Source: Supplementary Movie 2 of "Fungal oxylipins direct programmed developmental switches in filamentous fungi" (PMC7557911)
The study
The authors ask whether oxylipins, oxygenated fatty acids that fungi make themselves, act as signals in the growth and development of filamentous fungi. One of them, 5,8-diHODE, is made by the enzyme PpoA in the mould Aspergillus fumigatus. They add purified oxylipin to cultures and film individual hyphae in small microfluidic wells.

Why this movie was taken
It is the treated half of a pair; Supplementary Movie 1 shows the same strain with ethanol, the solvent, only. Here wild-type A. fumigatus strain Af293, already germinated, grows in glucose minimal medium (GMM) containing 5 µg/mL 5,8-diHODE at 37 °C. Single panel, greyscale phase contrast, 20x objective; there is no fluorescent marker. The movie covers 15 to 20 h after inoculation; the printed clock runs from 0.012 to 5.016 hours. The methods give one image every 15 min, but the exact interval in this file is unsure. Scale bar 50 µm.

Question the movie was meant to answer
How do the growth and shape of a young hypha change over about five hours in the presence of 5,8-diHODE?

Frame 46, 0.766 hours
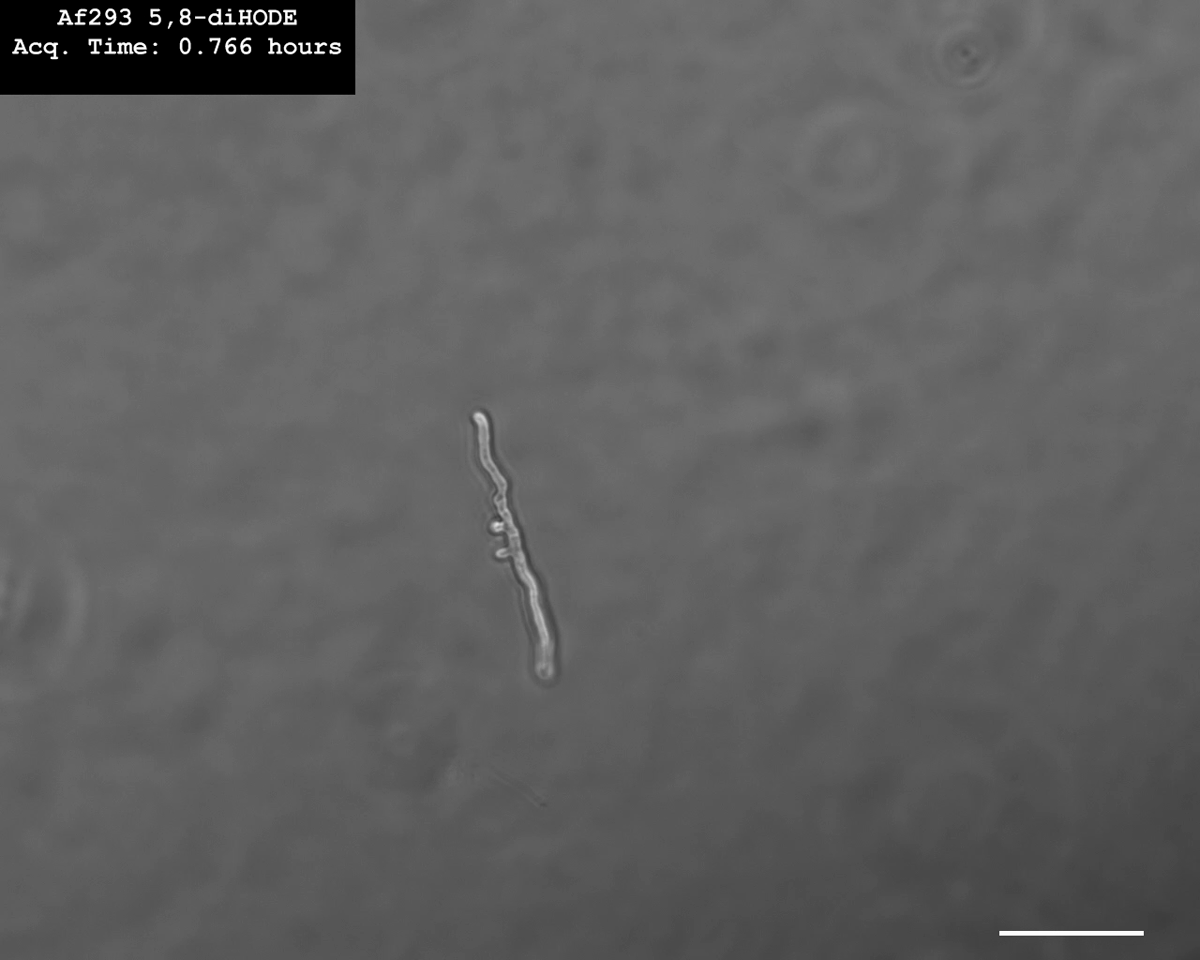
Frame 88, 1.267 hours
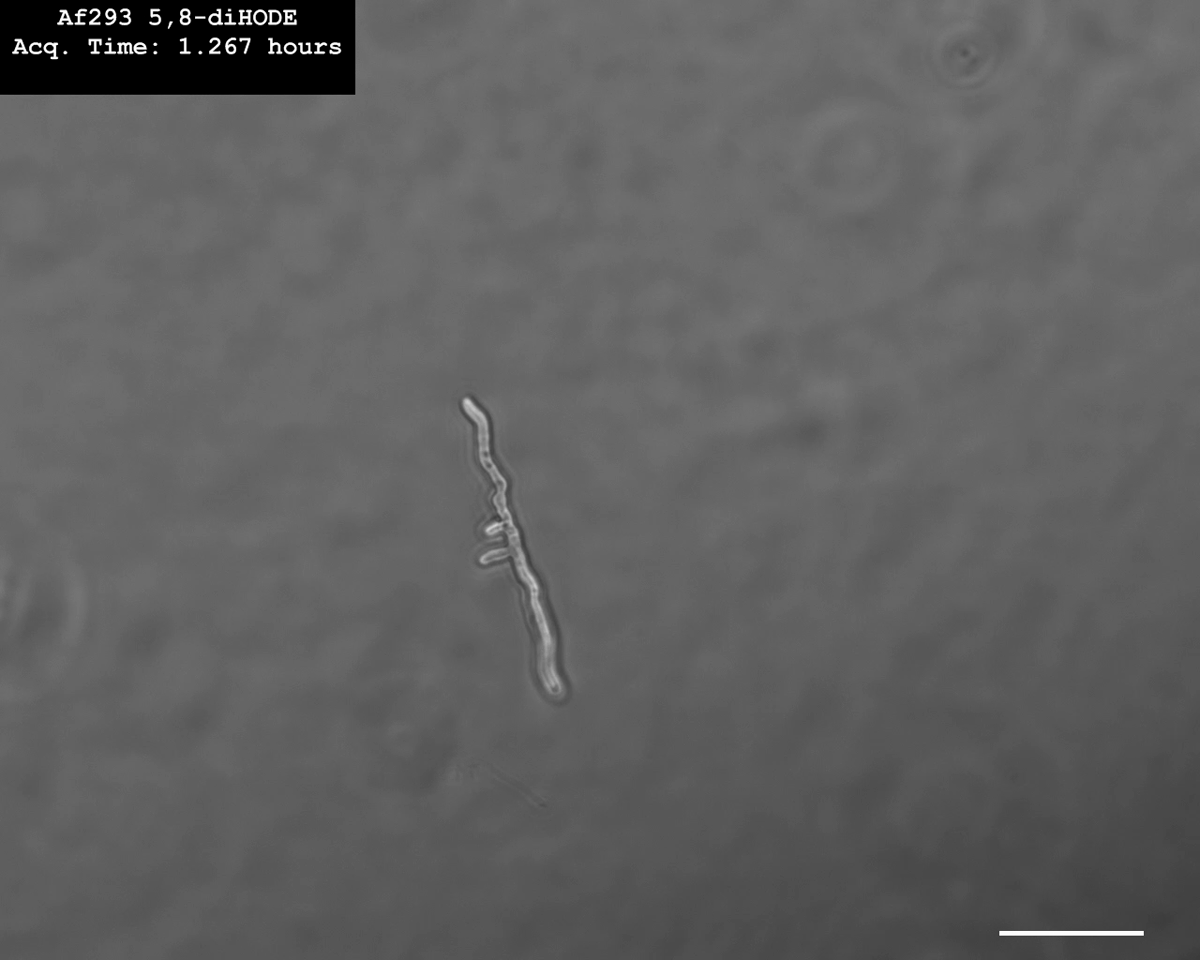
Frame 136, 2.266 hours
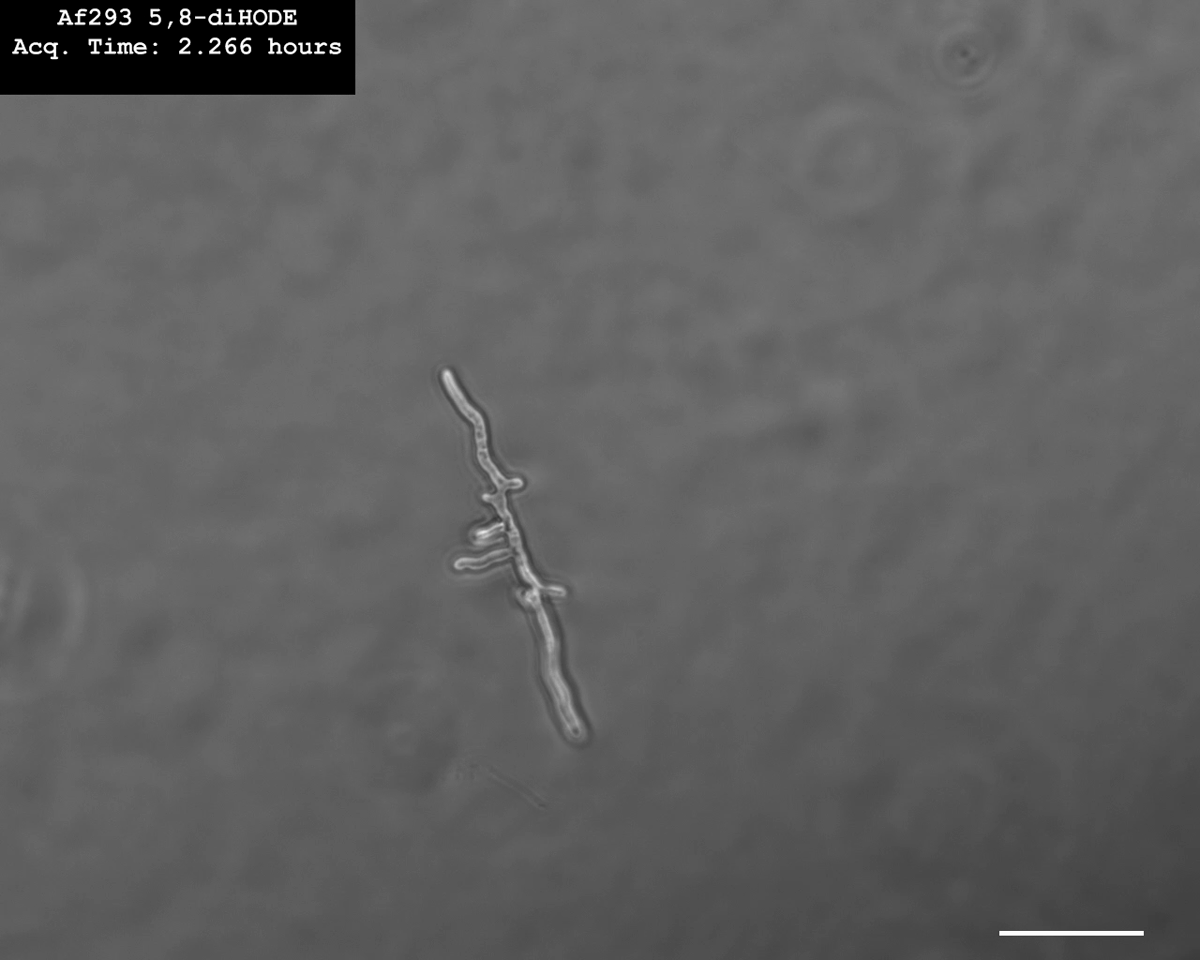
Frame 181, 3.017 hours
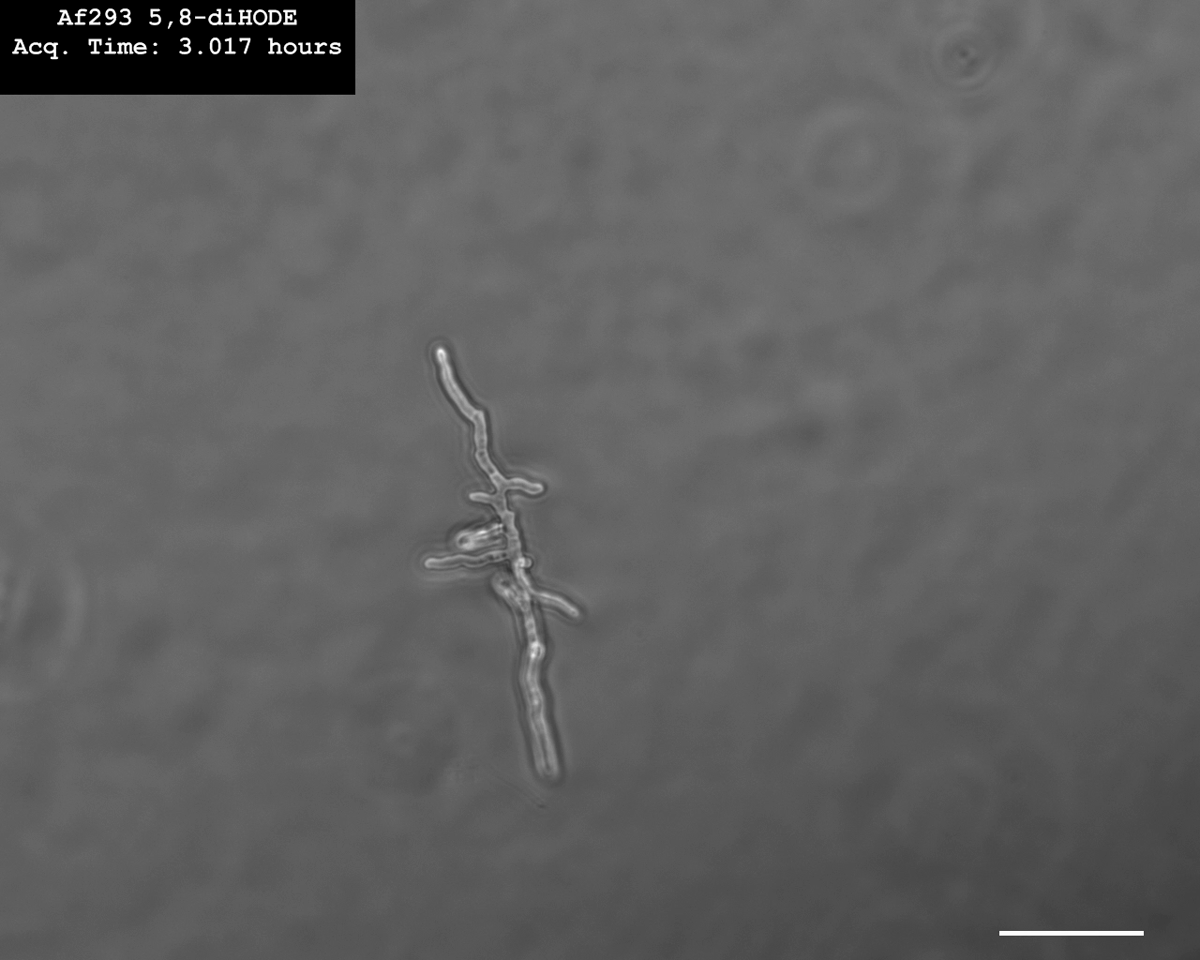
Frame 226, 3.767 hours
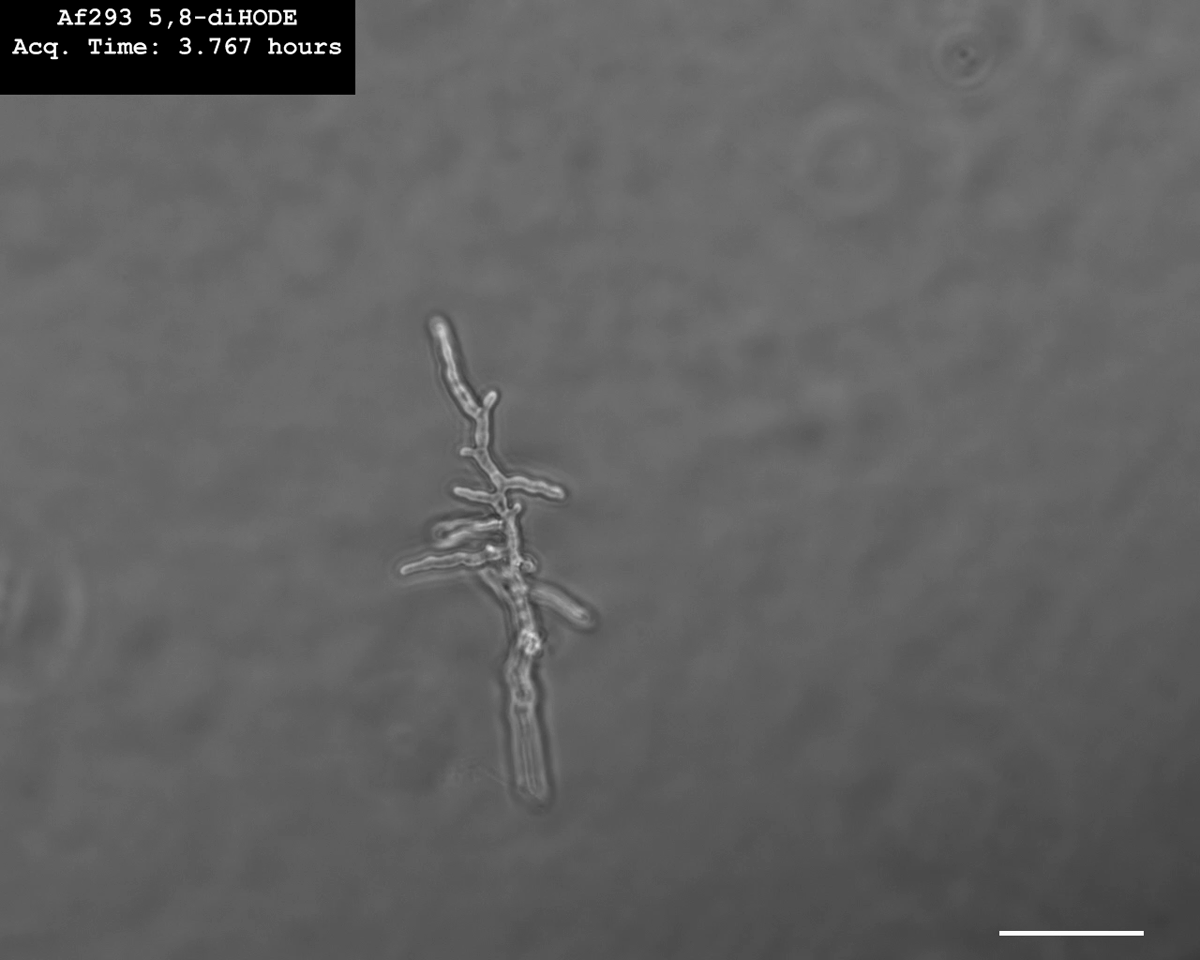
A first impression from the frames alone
Tip speed stays nearly flat while apices rise from two to about eighteen, which argues against simple competition for a shared supply. My notes give each main tip about 13 µm/h with two apices, 12–16 with eight, and 16–17 for the shorter arm with about eighteen; the longest branch also gained about 13 µm/h late on. If tips competed for a limited vesicle supply, the main tips should slow as rivals multiply. They do not; they only fail to accelerate as the ethanol tips do. An alternative inference is that 5,8-diHODE caps the capacity of each tip, for example by stiffer wall or a smaller Spitzenkörper, and the surplus membrane and wall enzymes then feed new sites. Branching would be an overflow from saturated tips, reversing the causal order proposed in my earlier notes. Slow tips are not evident in the CEA10 pair, so this may depend on strain or individual hypha.

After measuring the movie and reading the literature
Main tips keep steady pace while branches multiply
In the one oxylipin-treated Af293 hypha filmed, both original tips grew at a steady 10–16 µm/h while growing ends rose from 2 to about 19, but the whole fungus also grew about sevenfold (76 to 532 µm), so steady tips cannot show whether the ends share a common supply.

A mould hypha grows at its ends, and every new branch adds an end to be fed. The first reader saw two original ends of an oxylipin-treated hypha keep their pace while branches multiplied, and inferred that ends do not compete and that branching is overflow from capped tips. The tests that would decide, branch ablation and vesicle labelling in many hyphae, cannot be run here.

The observation holds for 2 of 2 main tips of one Af293 hypha. The movie contains 21 images 15 minutes apart. Traced from a fixed bend, the upper tip averaged 11.2 and the lower 14.4 µm/h, with no acceleration beyond reading error, while apices rose from 2 to about 19. Two buds were already out at the stated first frame. An automatic tracker agrees for the upper tip; for the swinging, blurred lower tip it shows a late drop. The same tracing shows both ethanol tips accelerating, to 42 and 35 µm/h, confirmed automatically.

The inference does not follow. Competition predicts slowing only for a fixed supply, and total length grew from 76 to 532 µm. From one hour on, length per apex stayed at 23–30 µm; in ethanol the same final length was shared by 11 apices, length per apex reached about 50 µm, and tips sped up. Mean extension per apex in the treated hypha fell from 14 to 9 µm/h, and many branches were slower than the main tips, so not all ends sit at a ceiling.

Order also speaks against overflow. A treated bud is out by 0.25 h, when main-tip speeds match ethanol (13.8 against 12.9 µm/h in the first hour); they part after about two hours. CEA10 treated tips reach 50–69 µm/h, so flatness appears in 1 of 2 treated movies.

I favour early branching dividing a growing supply, at about 45%, inferred. Several measurements cut against it. Length per apex fell 40% in two hours without the main tips slowing, so sharing is unequal. Treated growth per length dropped after two hours, so growth was not only redistributed. Ethanol tips still accelerated in the last hour although length per apex dipped. Tips isolated by closer septa (Fig 2d), as self-sustaining A. niger compartments suggest, or a cap on older Af293 tips, remain open.

The paper reports stunted apical growth with hyperbranching, but Fig 2 plots no tip speed. A hyperbranching A. niger mutant with slower tips, similar growth rate and fewer vesicles per tip is the nearest precedent, and branching from accumulated vesicles is an established model. What remains new is one hypha's time course, a new example of a known kind.

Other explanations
1. Per-tip cap with overflow (first reader), about 20%. For: both main tips flat near 10–16 µm/h; they hold speed while length per apex falls; paper reports more chitin (Fig 2e). Against: many branches run below the main tips (about 7 µm/h per branch late on; some buds barely move), so apices are not all saturated; buds precede any speed deficit in this pair; CEA10 treated tips reach 50–69 µm/h. A cap limited to older Af293 tips is not excluded.
2. Short compartments: each tip fed mainly by its own compartment, so distant branches do not compete, about 25%. For: shorter septal spacing with 5,8-diHODE (Fig 2d); cut A. niger apical compartments that go on growing keep their speed (PMC5519613); it would explain main tips unaffected as length per apex fell. Against: septa cannot be scored in this movie; CEA10 treated tips are fast.
3. Individual difference, or foreshortening of an arm leaving focus, about 10%. For: n=1; lower arm blurs. Against: the upper arm, near focus for about 3 h, is flat too, and the paper calls stunted apical growth the result of treatment.
1 and 2 can act together with the main account.

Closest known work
Nearest, PMC3722221 (opened passages): A. niger racA deletion. Same: more branches, slower tip extension on plates, similar specific growth rate (0.24 vs 0.22 per h), smaller vesicle pool per tip, read as the same vesicles spread over more tips. Differs: mutant, not oxylipin; no single-hypha speed course. Left as new: only the time course of tip speed against apex number in one 5,8-diHODE-treated Af293 hypha.
PMC4364911 (opened passages): says subapical branches are triggered by vesicle accumulation and describes Prosser & Trinci 1979 (branching from vesicles accumulating behind the tip). The overflow idea is thus in print.
PMC5519613 (opened passages): A. niger apical compartments that survive cutting keep their speed; no hyperbranching treatment.
PMC11069582 (opened passages): later 5,8-diHODE/caspofungin paper; hyperbranching, septation, chitin; a caspofungin shift from apical extension to lateral branching; no tip kinetics in what I read.
PMC10174577 (opened passages): ZfpA; no such kinetics in what I read.
From memory only, not opened: Katz/Goldstein/Rosenberger 1972 and Trinci's hyphal growth unit work; searches did not find them and one guessed id was not in the collection.

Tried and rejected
Automatic masks on raw frames captured the label or broke up in ethanol; replaced by seeded masks for treated and background subtraction for ethanol. Straight endpoint displacement for the lower tip rejected because the arm swings. Flat tip speed as a test of competition rejected, since total supply grows with length. Drift and repeated frames excluded as causes of the flatness. CEA10 speeds are straight-line displacements read by eye from coarse views and stop when tips leave the frame.

